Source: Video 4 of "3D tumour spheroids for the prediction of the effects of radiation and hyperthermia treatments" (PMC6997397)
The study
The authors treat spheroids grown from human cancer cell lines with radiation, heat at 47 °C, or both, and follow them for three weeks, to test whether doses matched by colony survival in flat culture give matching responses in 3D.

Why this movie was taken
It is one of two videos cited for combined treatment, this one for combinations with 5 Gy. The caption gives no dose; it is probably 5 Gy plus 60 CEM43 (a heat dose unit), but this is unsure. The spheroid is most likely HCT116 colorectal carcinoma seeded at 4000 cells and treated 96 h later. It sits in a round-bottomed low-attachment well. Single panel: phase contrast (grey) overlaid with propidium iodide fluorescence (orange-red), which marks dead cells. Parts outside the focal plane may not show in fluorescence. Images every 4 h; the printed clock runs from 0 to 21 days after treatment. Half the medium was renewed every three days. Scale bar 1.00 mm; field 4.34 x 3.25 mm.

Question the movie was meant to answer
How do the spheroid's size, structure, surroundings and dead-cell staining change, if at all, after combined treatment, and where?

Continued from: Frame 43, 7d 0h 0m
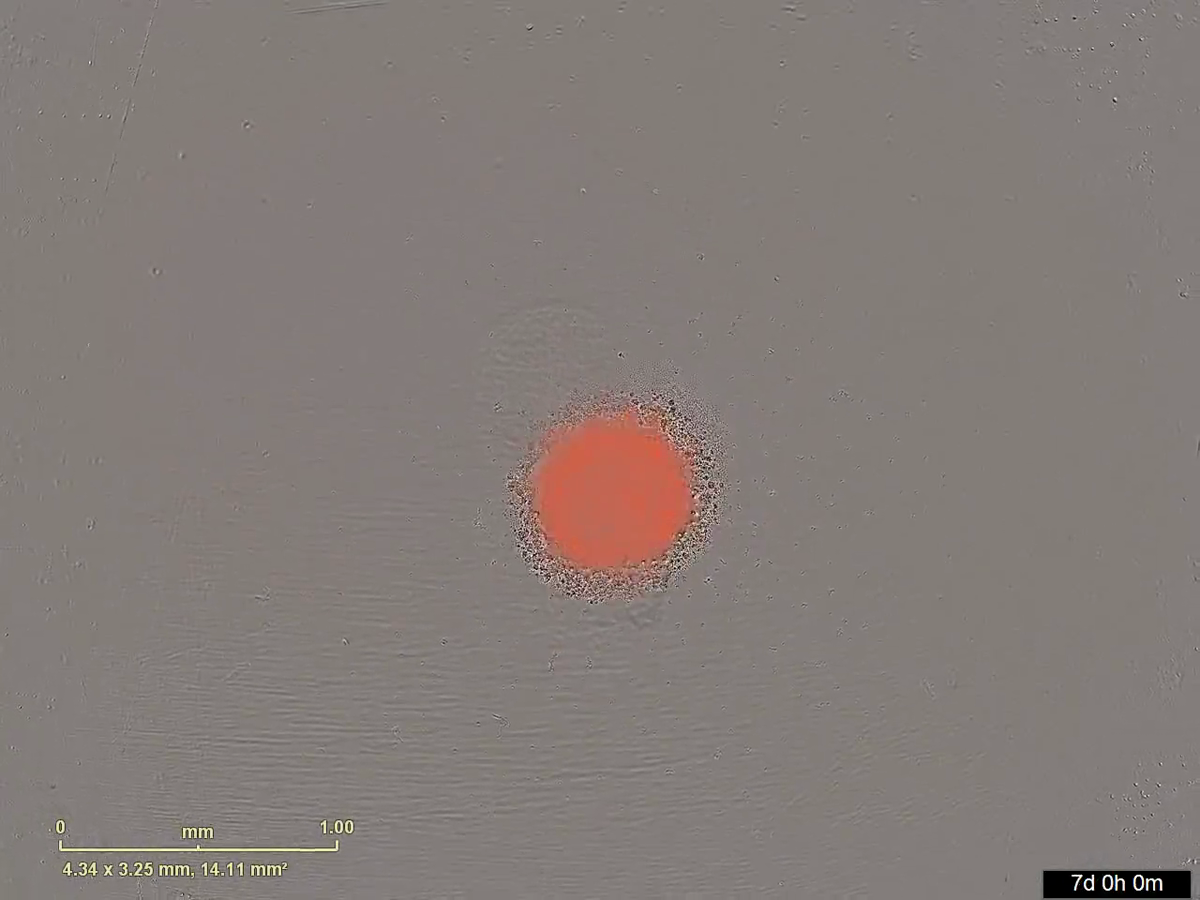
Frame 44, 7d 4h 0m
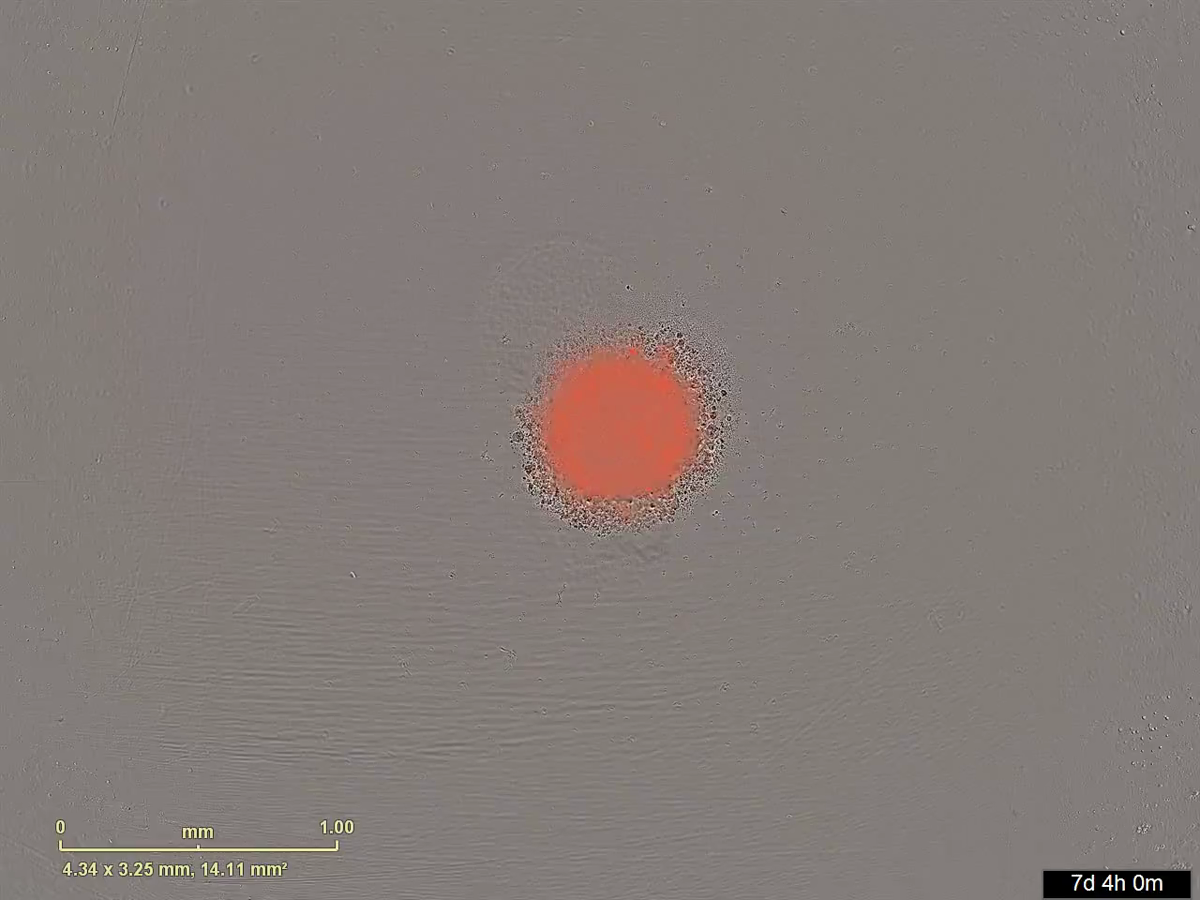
The dead spheroid changes little over these four hours, so breakdown at its surface is probably continuing slowly, with no sign of a burst of death or regrowth. The propidium iodide-stained body is about 0.55 mm across, a loss of roughly 0.02 mm that a slight focus change could explain. The collar stays in place around it with about the same outer extent. Its fragments may be held together by residual adhesions, matrix or released DNA, or may simply have settled there.

Small stained clumps now stand out in the collar beside two faces of the body, where the stain was more diffuse. They fit recently detached dead cells that keep their nuclei, though sharper focus may only be revealing them. A few larger, dark, unstained round bodies also show more clearly in the collar; they could be clumped debris, swollen remnants or intact cells, and none forms a growing cluster. The spheroid did not migrate: the marks and debris on the well shifted with it.

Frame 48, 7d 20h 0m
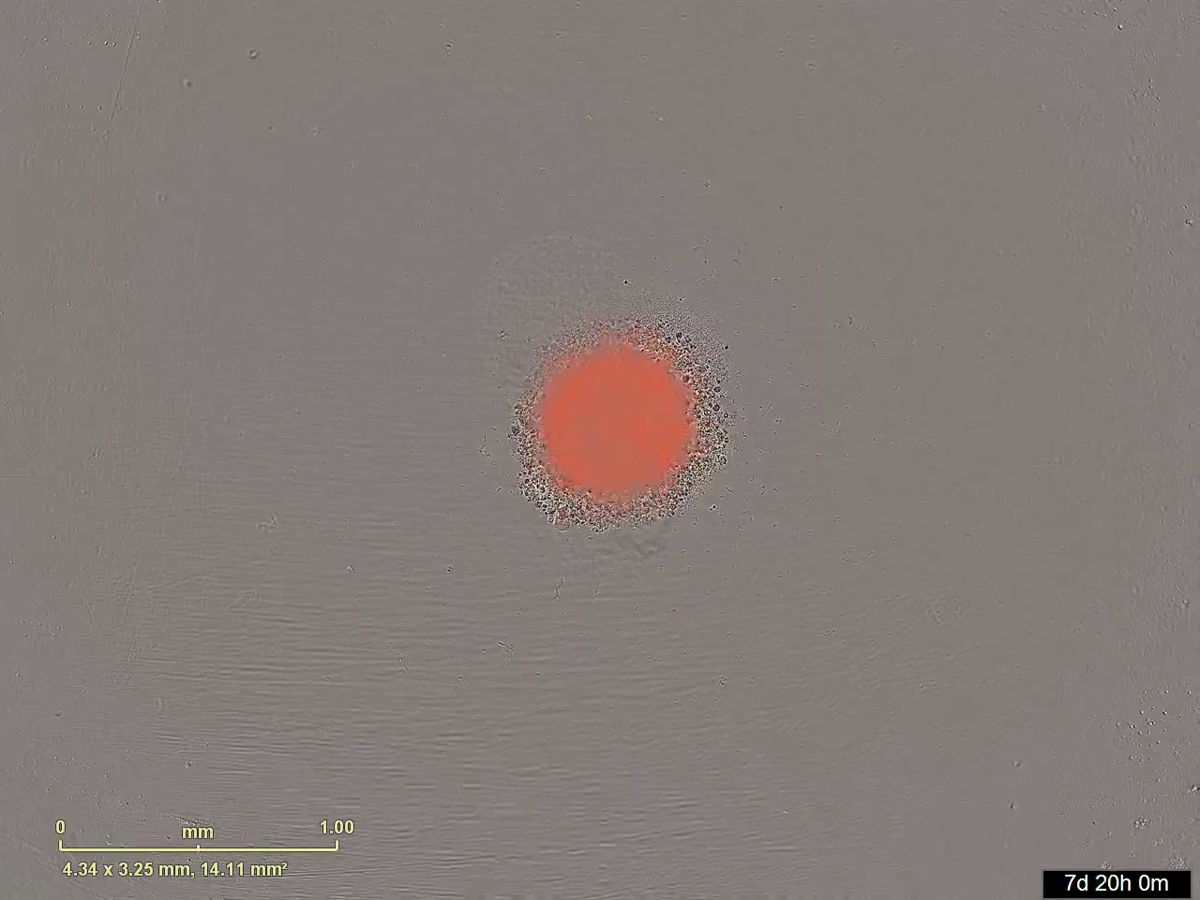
The dead spheroid is still breaking up at its rim, and more of what it sheds now carries leaky, stained nuclei. Over these 16 hours, propidium iodide-positive specks gradually appear around more of the inner collar, while the larger stained clumps beside the body give way to smaller, scattered spots. Dead cells are probably separating from one another as their remaining junctions and matrix fail. New membrane rupture among collar cells could also add spots, and changes in focus may reveal or hide some.

The solid body stays about 0.55 mm across and the collar keeps its extent, so loss is too slow to shrink the mass measurably over this time.

A pale, rounded body, roughly 50 µm wide, appears at the collar's outer edge late in the interval. It could be a swollen remnant, a blister or a giant radiation-damaged cell; it is not evidence of regrowth.

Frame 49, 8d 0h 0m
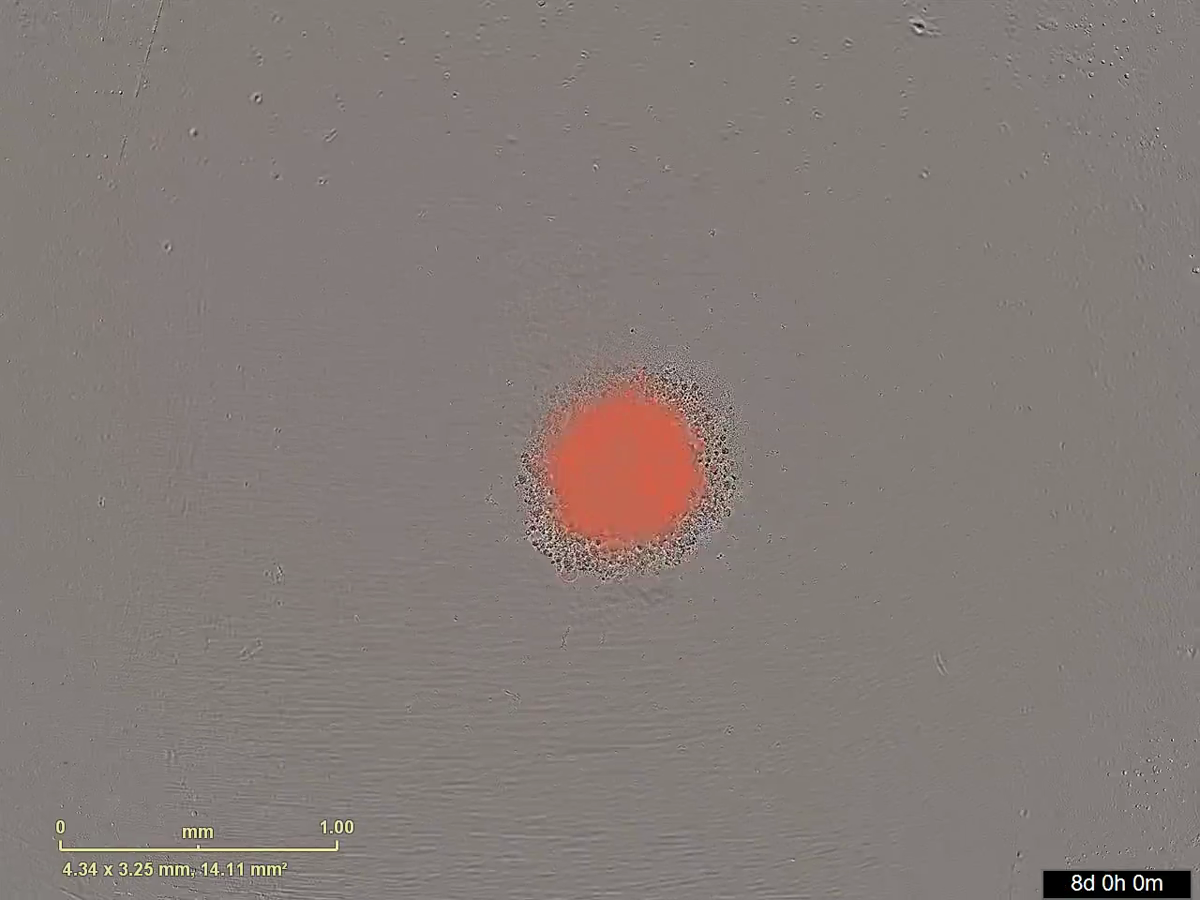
The dead spheroid is essentially unchanged over these four hours: it neither collapses nor regrows. The propidium iodide-stained body stays about 0.56 mm across, and the collar keeps its outer extent at a little under 0.8 mm. The whole mass shifts together with debris on the well, so the plate moved and the cells did not migrate.

Stained specks remain scattered in the inner collar, with a small stained tuft now clearer at one edge of the body. This tuft is probably a group of dead cells coming loose together, although a slight focus change could have revealed it. The fine grains outside the collar fit continued fragmentation into membrane pieces and organelles, but no measurable loss accompanies them.

The pale, rounded body at the collar's edge persists in the same place at about the same size, without dividing. At most a faint trace of dye lies over it, too weak to call it dead. Its persistence makes a passing bubble less likely, but a swollen remnant still cannot be told from an enlarged surviving cell.

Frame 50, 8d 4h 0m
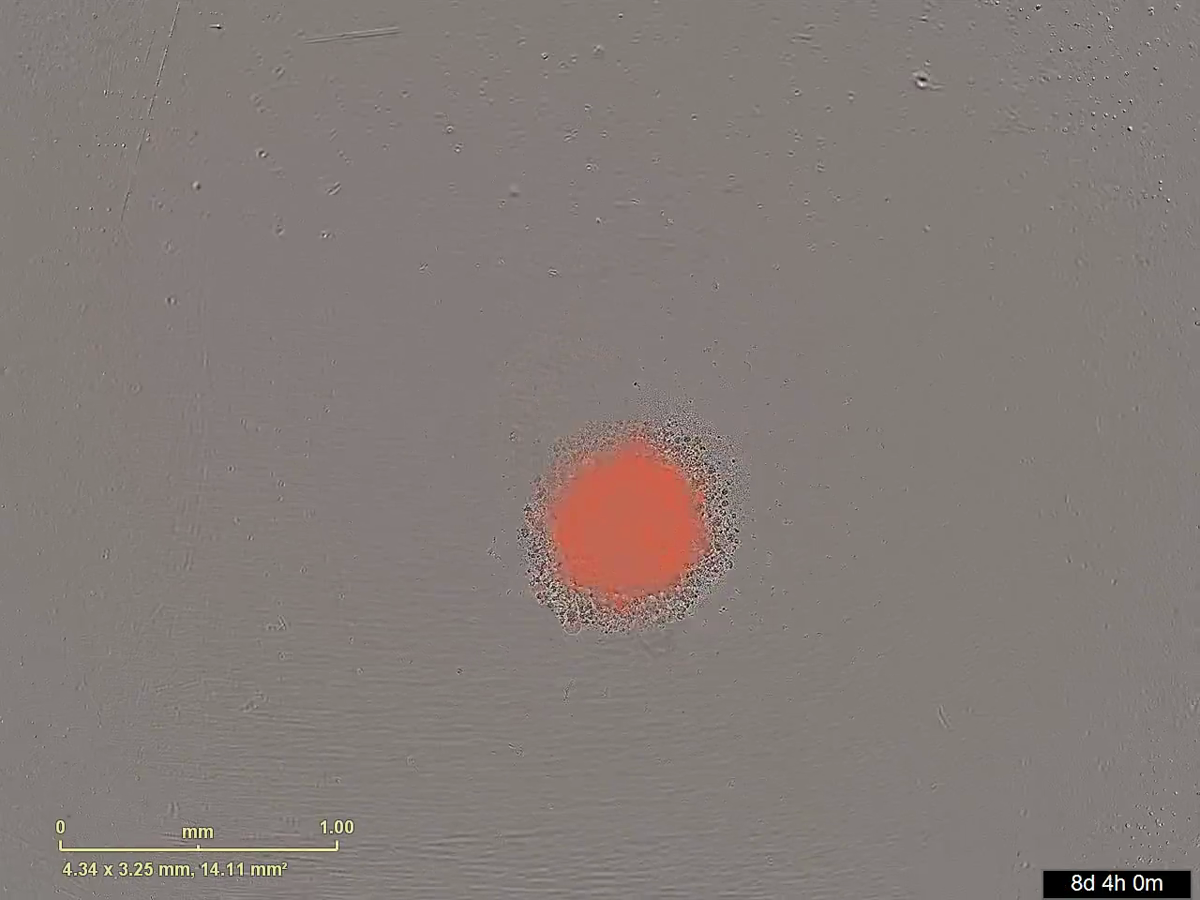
The dead spheroid is still loosening at its surface, in small local patches, without losing measurable bulk or regrowing. The propidium iodide-stained body remains about 0.55 mm across and its collar about 0.8 mm, but the body's outline becomes more angular. The stained tuft noted last time now sits on a broader stained base, and a second small tuft stands out at the opposite face, where the margin was more diffuse. Both are probably groups of dead cells parting from the mass as their remaining junctions and matrix fail. Focus also changed slightly, so part of this may be newly revealed, and outward growth is unlikely because the tufts themselves are stained.

The pale, rounded body keeps its place in the collar, neither dividing nor clearly taking up dye, so its identity stays open. The whole mass was displaced by about 0.2 mm along with debris on the well, so this was plate movement, not cell migration.

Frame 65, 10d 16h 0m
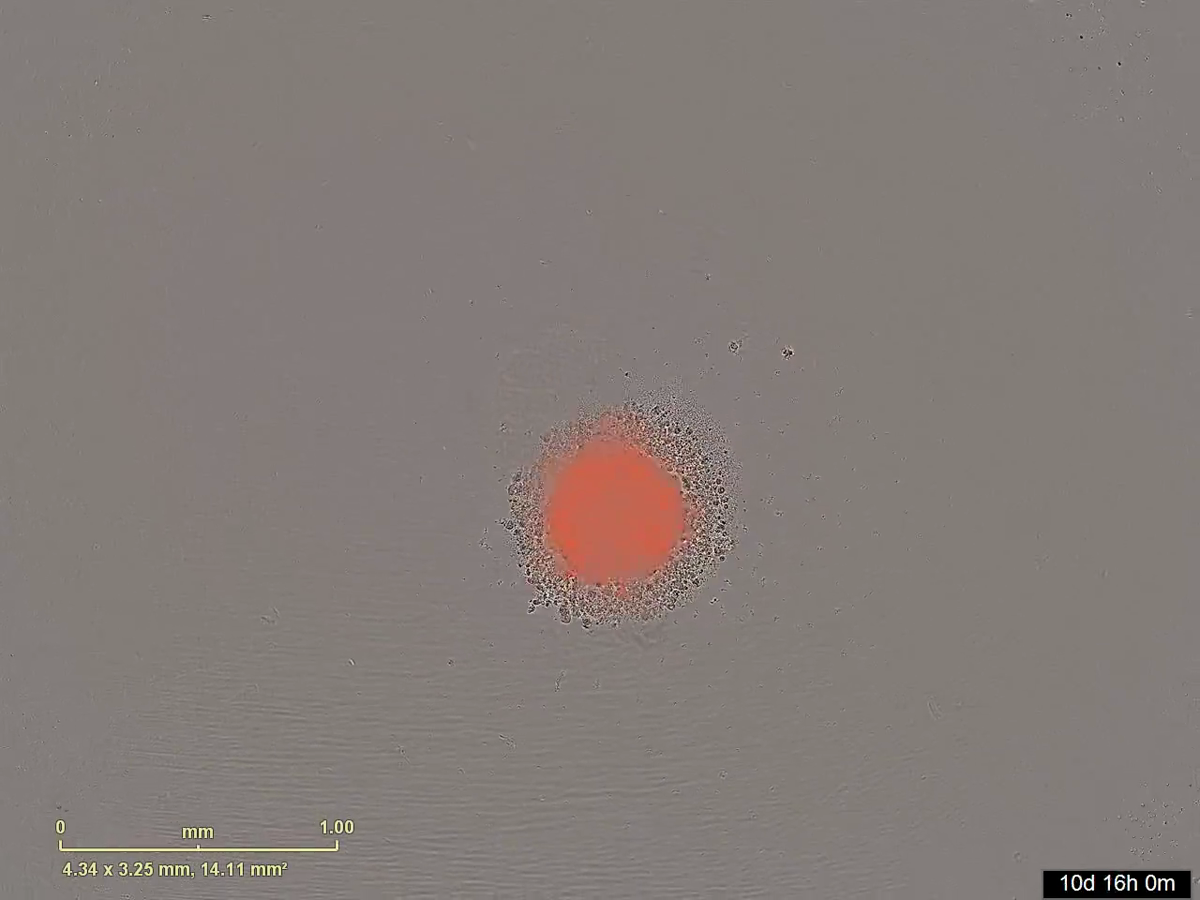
The dead spheroid is losing bulk again, probably as dead cells at its surface separate and break down into the collar. The propidium iodide-stained body shrinks gradually from about 0.56 to 0.52 mm and becomes rounder, while the collar holds its outer extent at about 0.8 mm and so widens inward. The stained tufts fade into weaker, speckled patches outside the solid margin. This supports local detachment rather than outgrowth, with nuclear DNA probably degrading afterward, although focus also affects their sharpness.

The pale body at the collar's edge keeps its place but narrows from about 60 to 40 µm from about 8d 16h and darkens, until it is one knobbly lump among others. Shrinkage without division fits a swollen remnant collapsing better than a growing survivor. A second rounded lump, about 40 µm wide, comes to stand out near it at about 9d 20h. None grows into a compact unstained colony. Two dark clumps appear beyond the collar around day nine, then stay put without enlarging. Medium renewal, due every three days, probably carried them there, so they are not evidence of new growth.

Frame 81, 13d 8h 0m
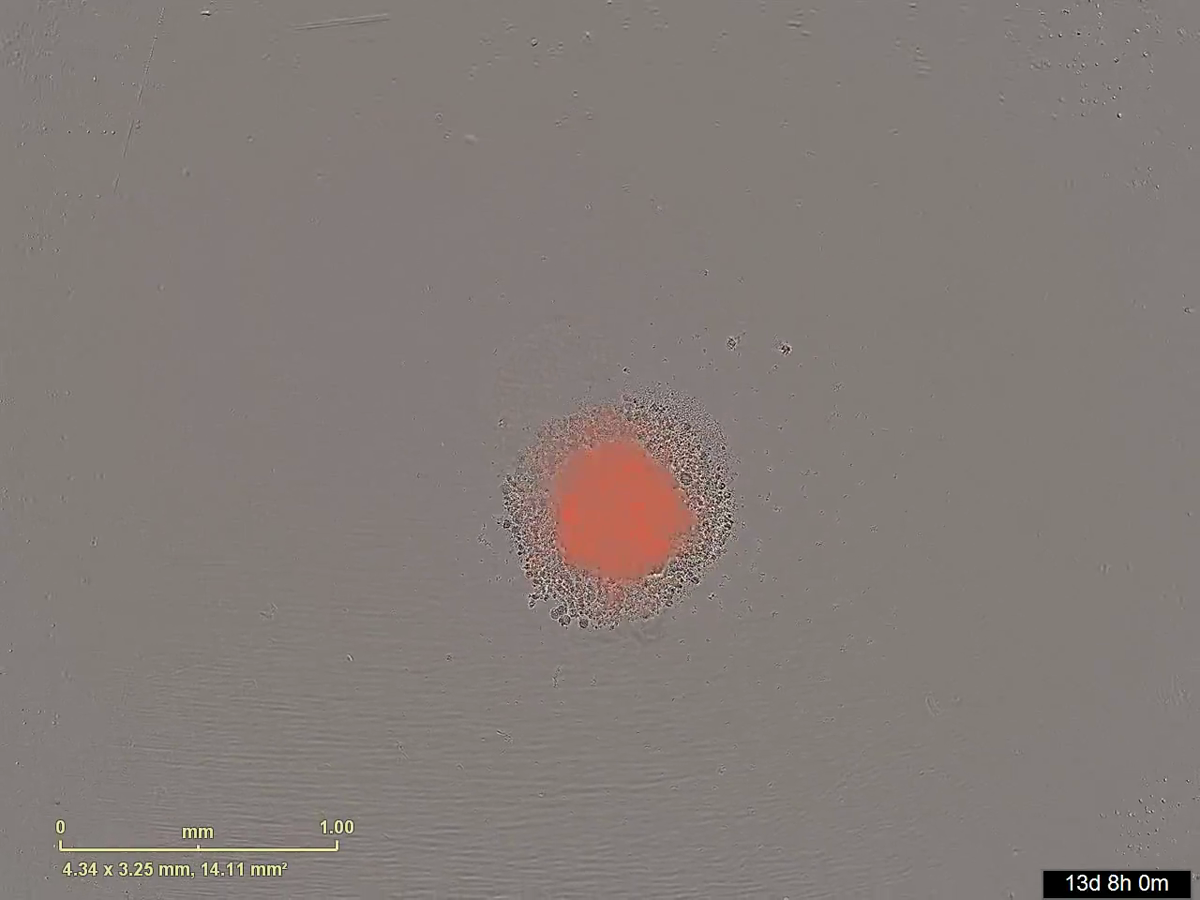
The dead spheroid keeps eroding, but unevenly. One flank of its propidium iodide-stained body gradually gives way to weak, speckled stain, so the collar there thickens while its outer edge barely moves. Dead cells on that side are probably separating and fragmenting in place. The opposite flank becomes pointed, leaving the body angular and still about 0.5 mm across. Because that point is stained, it more likely reflects uneven crumbling or slumping than growth.

Propidium iodide weakens slightly and looks more mottled by the end. Nuclear DNA may be degrading inside the solid body too, although dye dilution at medium renewal or a focus change could do the same.

At the collar's edge, on the side away from the two stationary clumps, a few unstained rounded lumps, about 35–40 µm wide, become more distinct. They could be aggregated debris, swollen remnants, or enlarged or clustered survivors. They deserve watching, but thirteen days after treatment none has become an expanding colony.

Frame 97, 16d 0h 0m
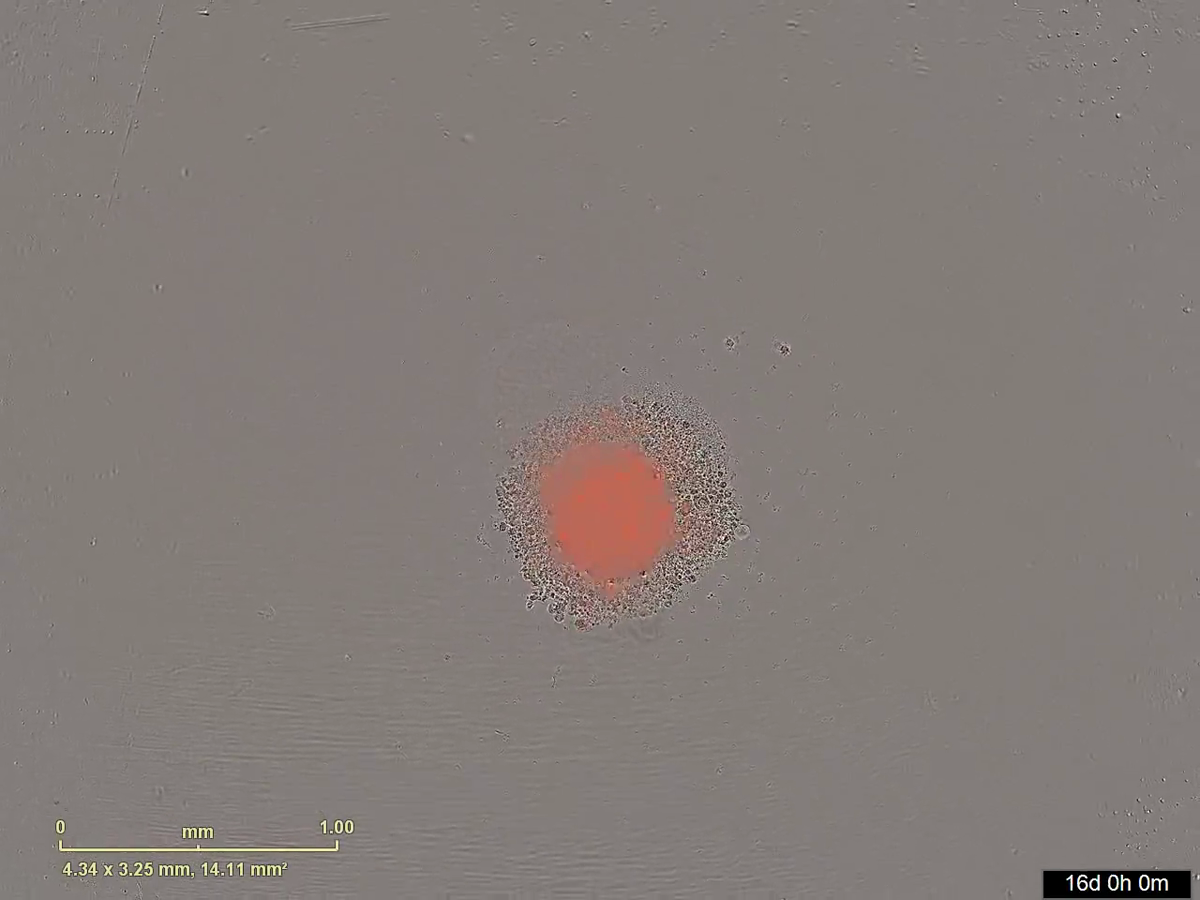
The dead spheroid keeps coming apart, and its pointed flank is now going the way the opposite one went. That point blunts gradually and is replaced by a wider collar holding propidium iodide-stained specks, so it was a remnant being undermined rather than an outgrowth. The flank that had already frayed gains a smooth, paler stained shoulder, perhaps where the weakened mass has slumped or tilted out of focus. The compact body is slightly under 0.5 mm across, while the collar spreads a little, to about 0.87 mm, as expected if fragments loosen and settle outward.

Among the rounded lumps at the collar's edge, stain first gathers just inside them, from about day 14.5. At 15d 4h to 15d 8h one lump then swells from about 35 to nearly 50 µm as it takes up dye, and it keeps both to the end. Swelling together with dye entry suggests late loss of membrane integrity, although dye-binding debris settling on it is possible. Neighbouring lumps do not enlarge, so no colony is forming. A pale, vesicle-like body appears abruptly at the blunted flank's outer edge at 15d 16h and rounds up to roughly 50 µm by 15d 20h. It could be a membrane blister, a swollen remnant or a bubble; its sudden appearance does not suggest division.

